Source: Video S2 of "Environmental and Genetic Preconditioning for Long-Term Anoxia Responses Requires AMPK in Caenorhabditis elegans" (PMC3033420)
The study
The authors expose adult hermaphrodites to three or four days without oxygen and test how growth temperature, E. coli food strain, the drug metformin and mutations or RNAi in metabolic signalling genes affect their condition afterwards. After 24 h of recovery in air, animals are scored by prodding and by looking at movement, behaviour and body morphology.

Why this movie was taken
It is one of two example movies illustrating the scoring categories used for animals after anoxia. It shows a wild-type adult hermaphrodite raised at 25°C and exposed to three days of anoxia (at 20°C), on an NGM agar plate. The food is uncertain: the caption says E. coli OP50, but the main text cites this movie for animals fed E. coli HT115. Greyscale stereomicroscope time-lapse, single panel, no fluorescent marker. The methods state 2 s between images, for at least 20 s; the file has 30 frames. No clock or scale bar is printed.

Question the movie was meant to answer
What are the motility and visible body morphology of this animal after the anoxia treatment?

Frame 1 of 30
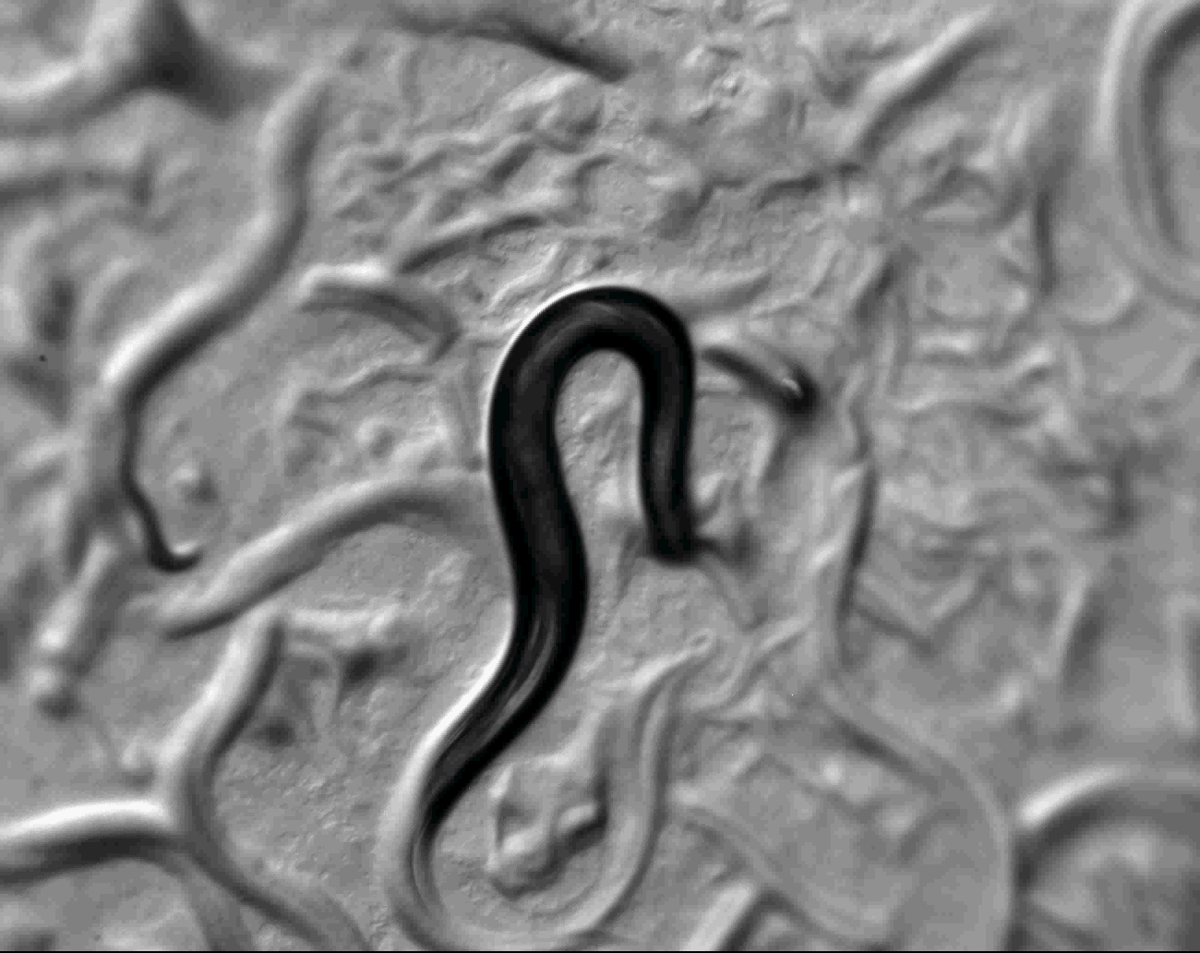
This is an adult *C. elegans* hermaphrodite, a hydrostatic tube in which pressurised fluid and a tough cuticle hold the body's shape while longitudinal muscle bends it. Motor neurons normally contract dorsal and ventral muscle in alternation, and the bends travel along the body to drive crawling. That work needs ATP. Without oxygen, mitochondrial respiration stops, and worms are known from other work to enter suspended animation, living on glycolysis and reduced demand. The movie, presumably taken after the 24 h recovery in air, asks whether three days of anoxia left nerve, muscle and body structure able to work again.

The worm holds a deep hook along one half of its body and a shallower opposite curve along the other, a posture compatible with crawling, though a single frame cannot separate active bending from a fixed shape. Its outline is smooth and full, without obvious kinks or collapse, so turgor and cuticle seem largely intact. The trunk looks dense, probably because the intestine and gonad block transmitted light; pale lengthwise streaks where it narrows could be internal structure or optical. The blunter end is probably the head and the tapering end the tail. A groove continues beyond the taper, suggesting that this worm has crawled here, but other furrows cross the lawn and the groove cannot be dated.

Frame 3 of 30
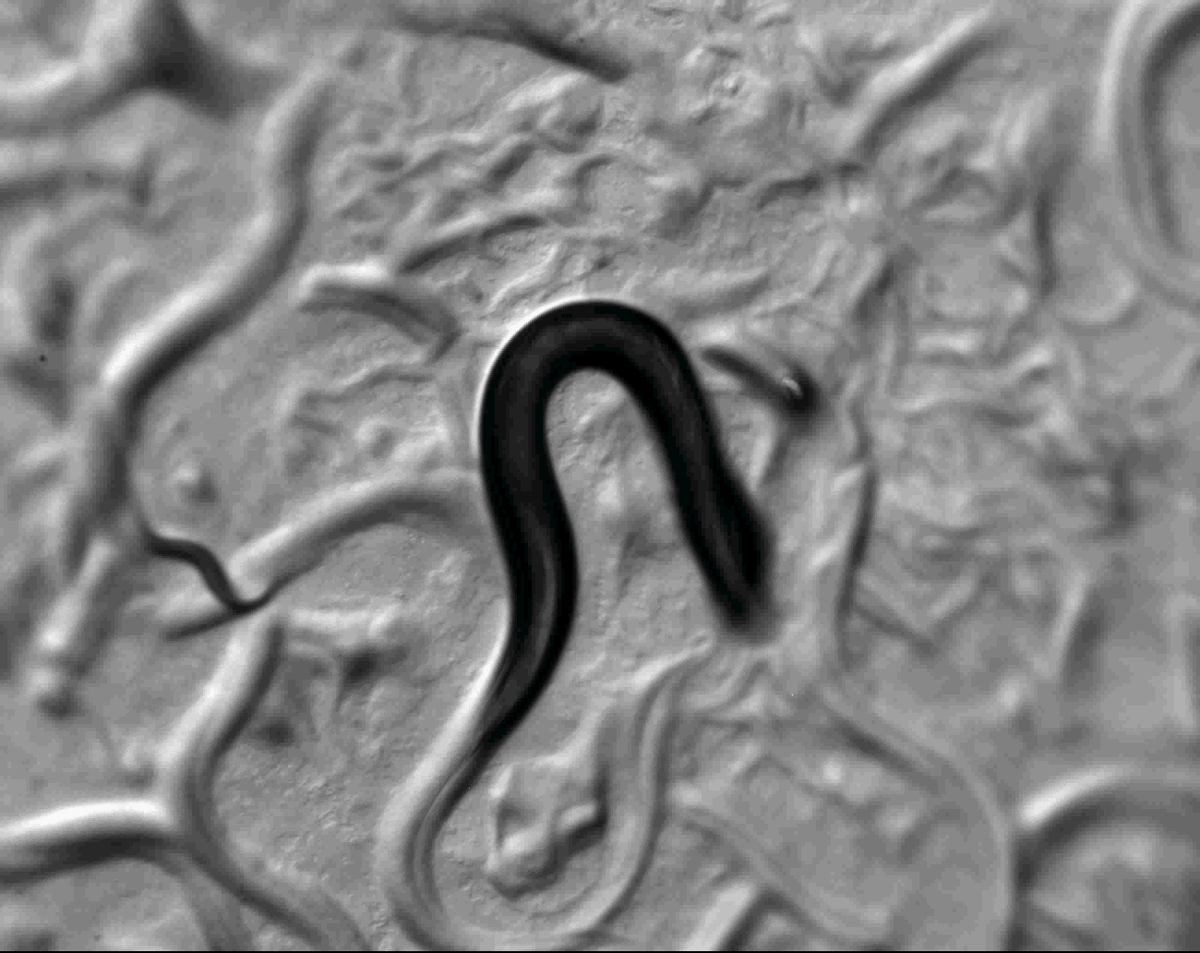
The worm is crawling forward, so its motor circuit and at least part of its body-wall muscle are working after anoxia, and the hooked posture was not rigid. Over a nominal 4 s the tail end draws up the groove by roughly one to one and a half body widths, most of it in the first 2 s, while the head advances. The hook opens somewhat but stays nearly in place on the agar as the trunk slides through it. Probably contraction is passing backward from segment to segment, and the groove resists sideways slip, turning bending into forward thrust.

The head swings outward, then partly back, as expected if head motor neurons are steering or exploring. Its tip now appears tapered, so the blunt end in the first frame was probably partly hidden or out of focus. The nearby bulge moves with the head; a raised head or liquid film could produce it, so it is not clear evidence of damage.

A much smaller worm, probably a larva, also crawls nearby; its anoxia history is unknown.

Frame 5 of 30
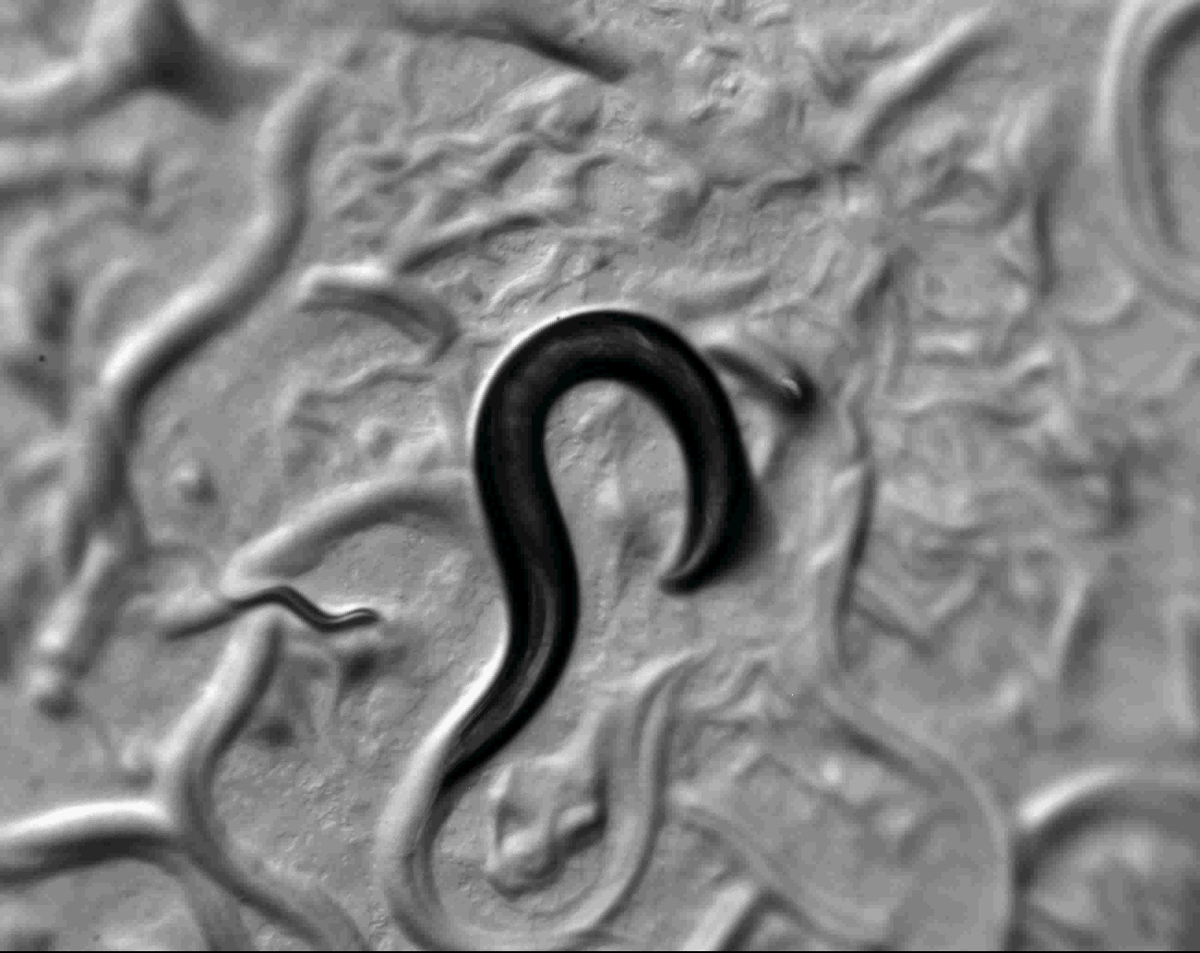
The adult has stopped advancing and started to slip backward, a change that needs coordinated nerve and muscle control. Over a nominal 4 s the end taken as the tail pushes back down the groove by a little less than one body width, reversing its earlier withdrawal, while the opposite end curls into the hook instead of reaching ahead. In healthy worms such a switch reflects command interneurons shifting drive from forward (B-type) to backward (A-type) motor neurons. That probably happened here, although the slip is short and the middle of the body barely changes place.

The inward curl steepens step by step along a smooth arc, so muscle on the inner side is probably shortening while the outer side relaxes. The head–tail assignment still rests on taper alone; if it is wrong, this is forward crawling.

The bulge stays outside the bend as the tip curls away, which fits a liquid film or out-of-focus edge better than swollen tissue. The larva crawls on by about its own length.

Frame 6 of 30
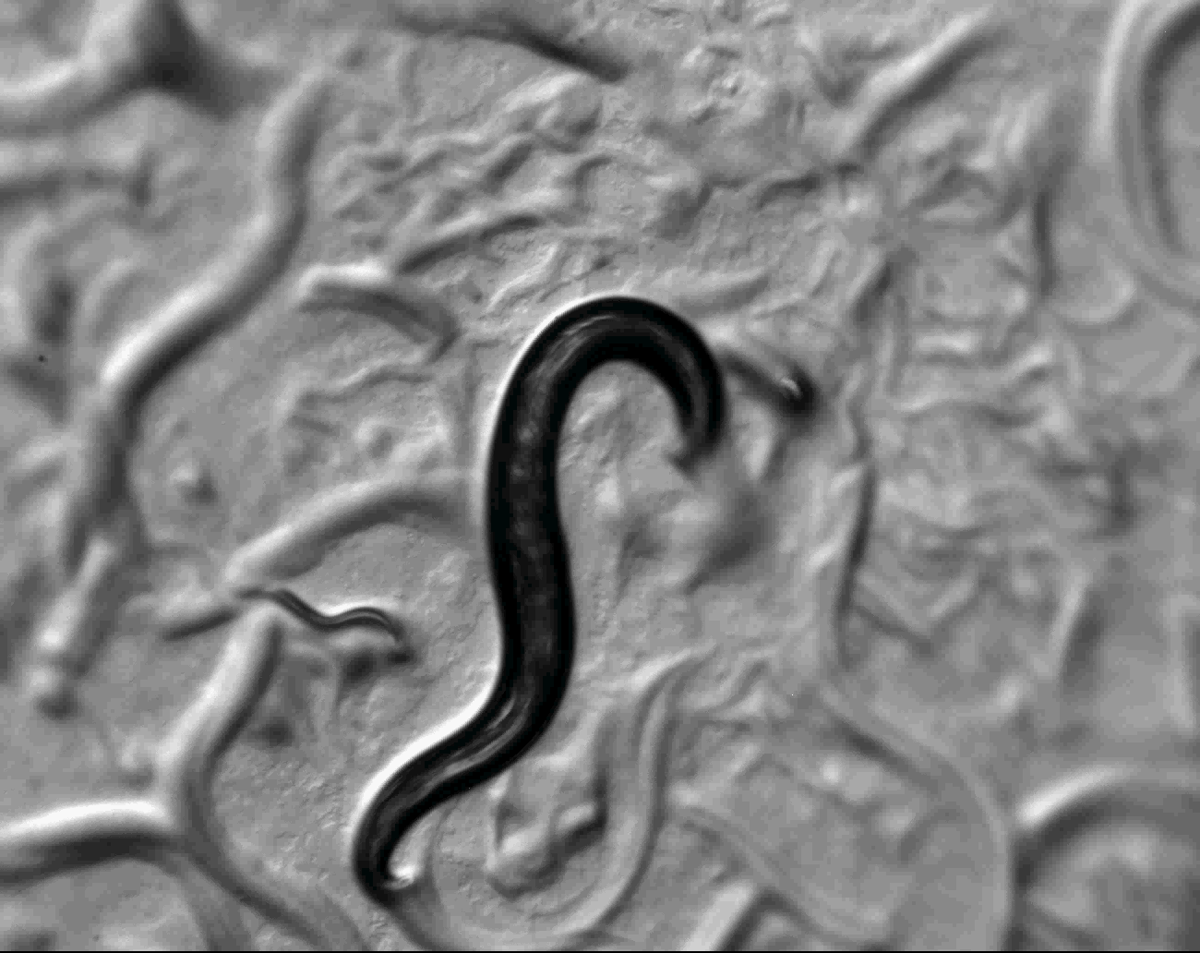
The adult now carries its backing movement through the whole body: in a nominal 2 s both ends slide about one and a half to two body widths in the same direction. The bends stay almost fixed on the agar while the trunk passes through them, so the hook's free arm shortens and a new bend forms at the leading end. This is what a wave of alternating dorsal and ventral contraction produces, and it suggests that nerve–muscle coupling works along most of the body.

The leading end, earlier a fine taper, now looks rounded as it curls out of the old groove, probably because the tail is sharply bent and its tip is hidden. The pale lines of the hind body still follow behind it, and the withdrawing end is the one that swung freely when the worm first advanced. I therefore read this as a reversal, although no clear anatomical mark of head or tail is resolved yet.

A blurred shadow stays where the bulge was after the body withdraws, so it was probably lawn relief or liquid, not swollen tissue. The body outline remains smooth. The larva keeps crawling.

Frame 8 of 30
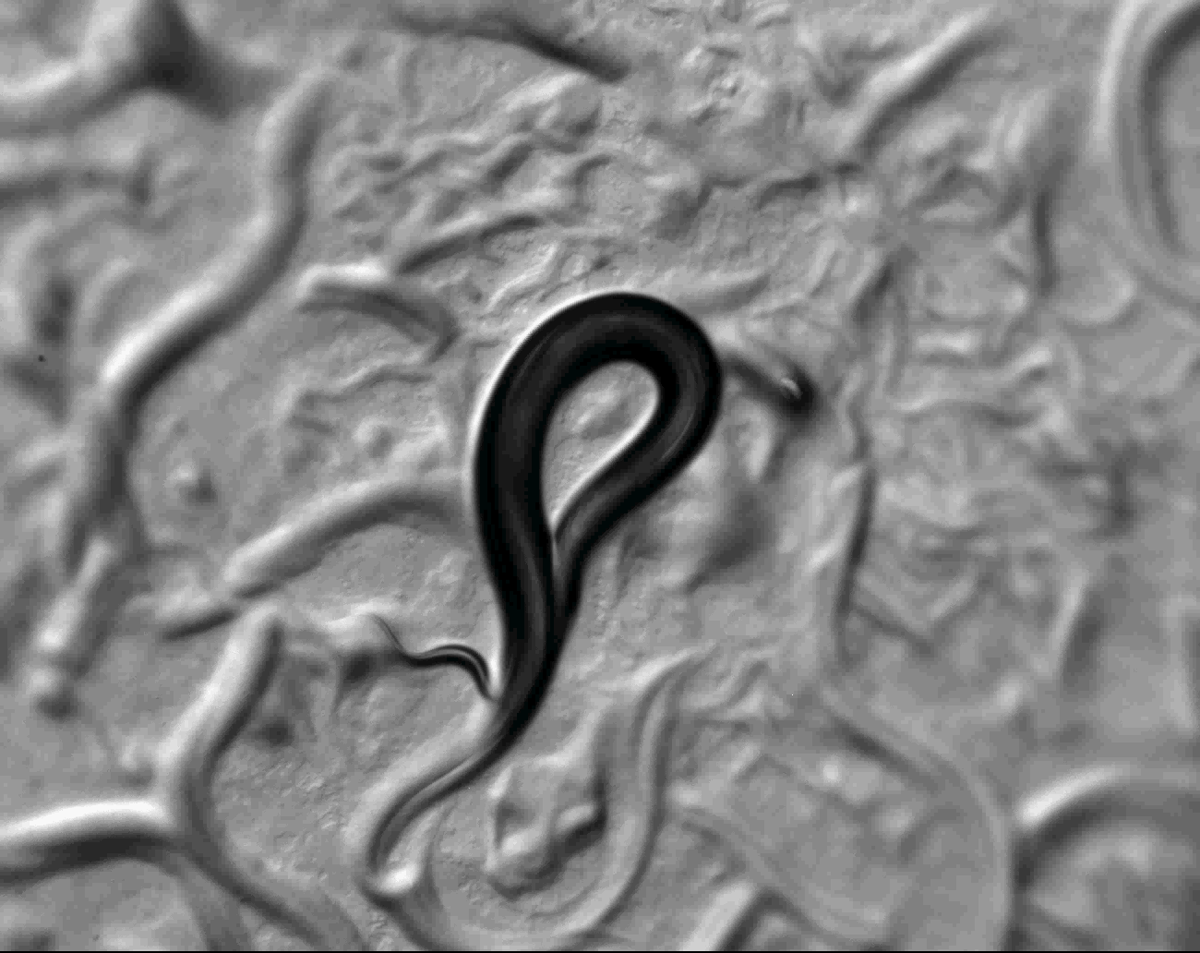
The adult has switched back to forward movement and is making a very tight turn, drawing the head end back alongside its own trunk. Within the first nominal 2 s the hook curls until its tip meets the flank. Over the next 2 s more body slides round the bend and the tip runs toward the tail. The hind body is drawn up by roughly two to two and a half body widths over the 4 s, tapering as it goes and leaving an empty furrow where thick trunk lay. Both ends thus advance together behind the end that curls, which supports calling it the head and the earlier backing a real reversal.

A reversal followed by such a turn resembles the omega turn. In healthy worms it starts as a steep ventral head bend when forward movement resumes, and the head slides along the ventral side (PMC3614513). No vulva is visible, so the bending side is unproven. The loop stays smooth and unkinked, so muscle can shorten strongly without the body wall buckling. The larva reaches the adult's flank only after the turn has begun, so that contact did not trigger it.

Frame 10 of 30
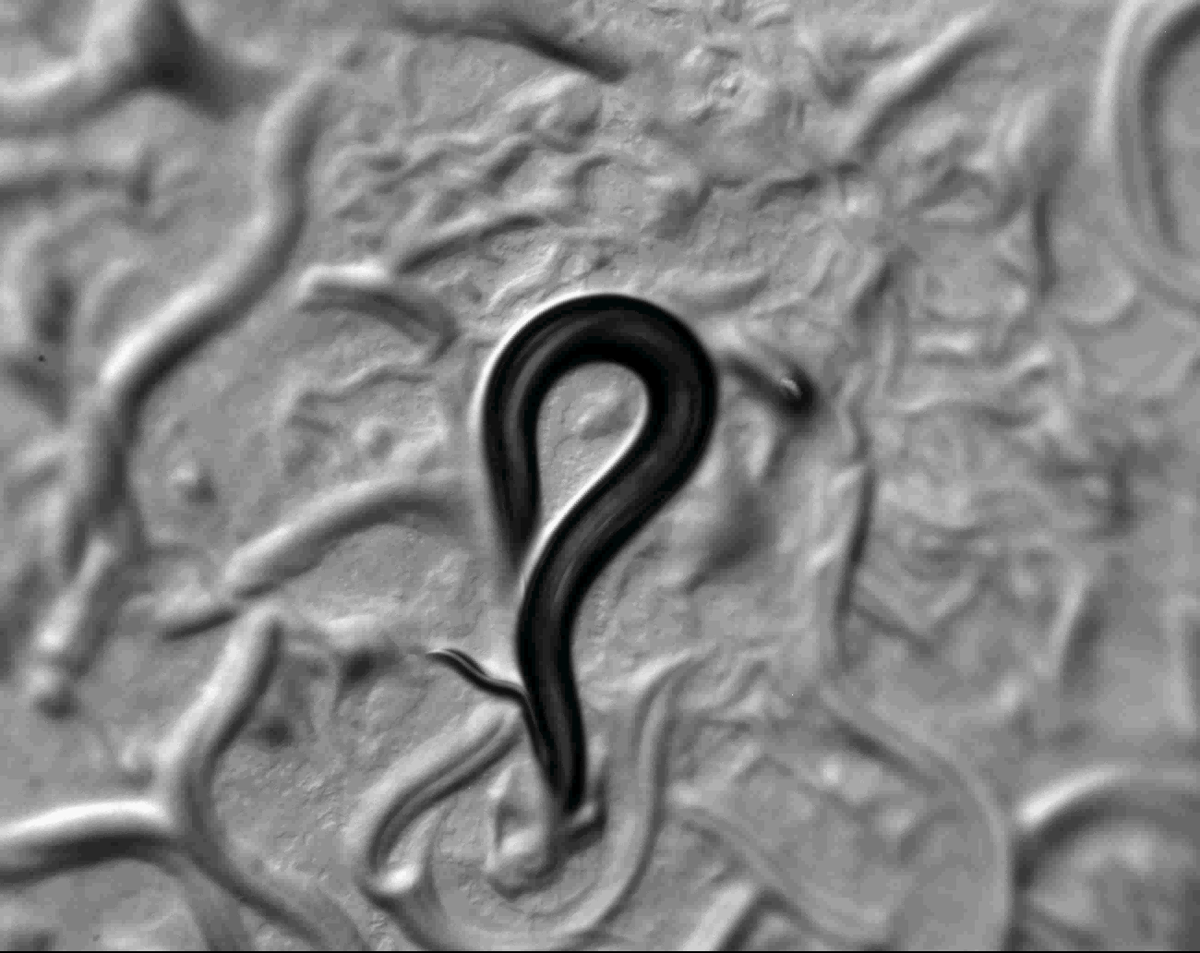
The adult is completing its turn and crawling out of it, heading back past its own tail, so the sharp bend was a real reorientation and not a cramp. Over a nominal 4 s the head end advances and the hind body is drawn up toward the loop, each by roughly two and a half body widths. The loop stays almost fixed on the agar as the body flows through it, so contraction is probably passing to successively more posterior segments at the rate the worm advances.

Behind the head, the trunk now bends the opposite way to the loop. Motor neurons have therefore probably shifted drive to the opposite muscle bands, restoring the dorsal–ventral alternation of ordinary crawling. This strengthens the omega-like reading, though the bending side remains unproven. The head crosses the tail region without visibly stalling. The tail now narrows to a blurred tip close beside the crossing trunk.

The larva slides along the adult's front flank, with no obvious withdrawal by the adult.

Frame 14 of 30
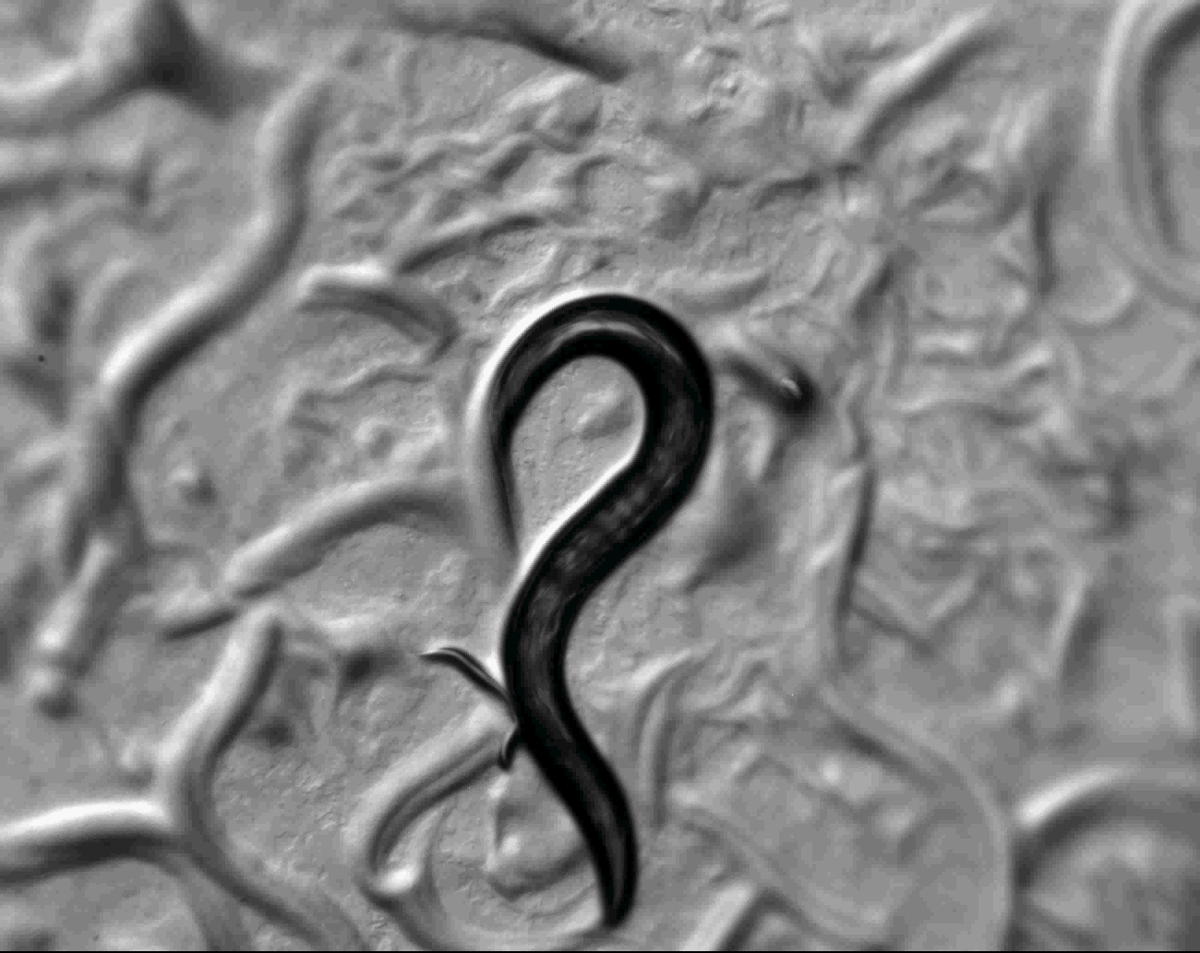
The adult pauses partway out of its turn, steers with its head, then crawls on, so it can interrupt forward drive and restart it. It advances slightly over the first nominal 2 s. For about 4 s the tail then holds its place or slips back a little while the head curls to one side and swings to the other. In the last 2 s the head straightens and pushes ahead, and the tapering tail is drawn up into the loop by more than one body width. Head motor neurons are probably alternating dorsal and ventral muscle, and the new neck bend then sets the path for the trunk.

Sharper moments show pale, rounded bodies in a row through the mid-body. They could be embryos or oocytes, but post-anoxic cavities or altered tissue are also possible, so an intact outline does not prove normal internal anatomy. In the mid-body, lengthwise streaks replace this texture when the worm moves, so there they are probably motion blur. A pale lengthwise band in the hind body persists through the pause and is more likely anatomy.

The larva keeps wriggling against and partly beneath the adult's flank.

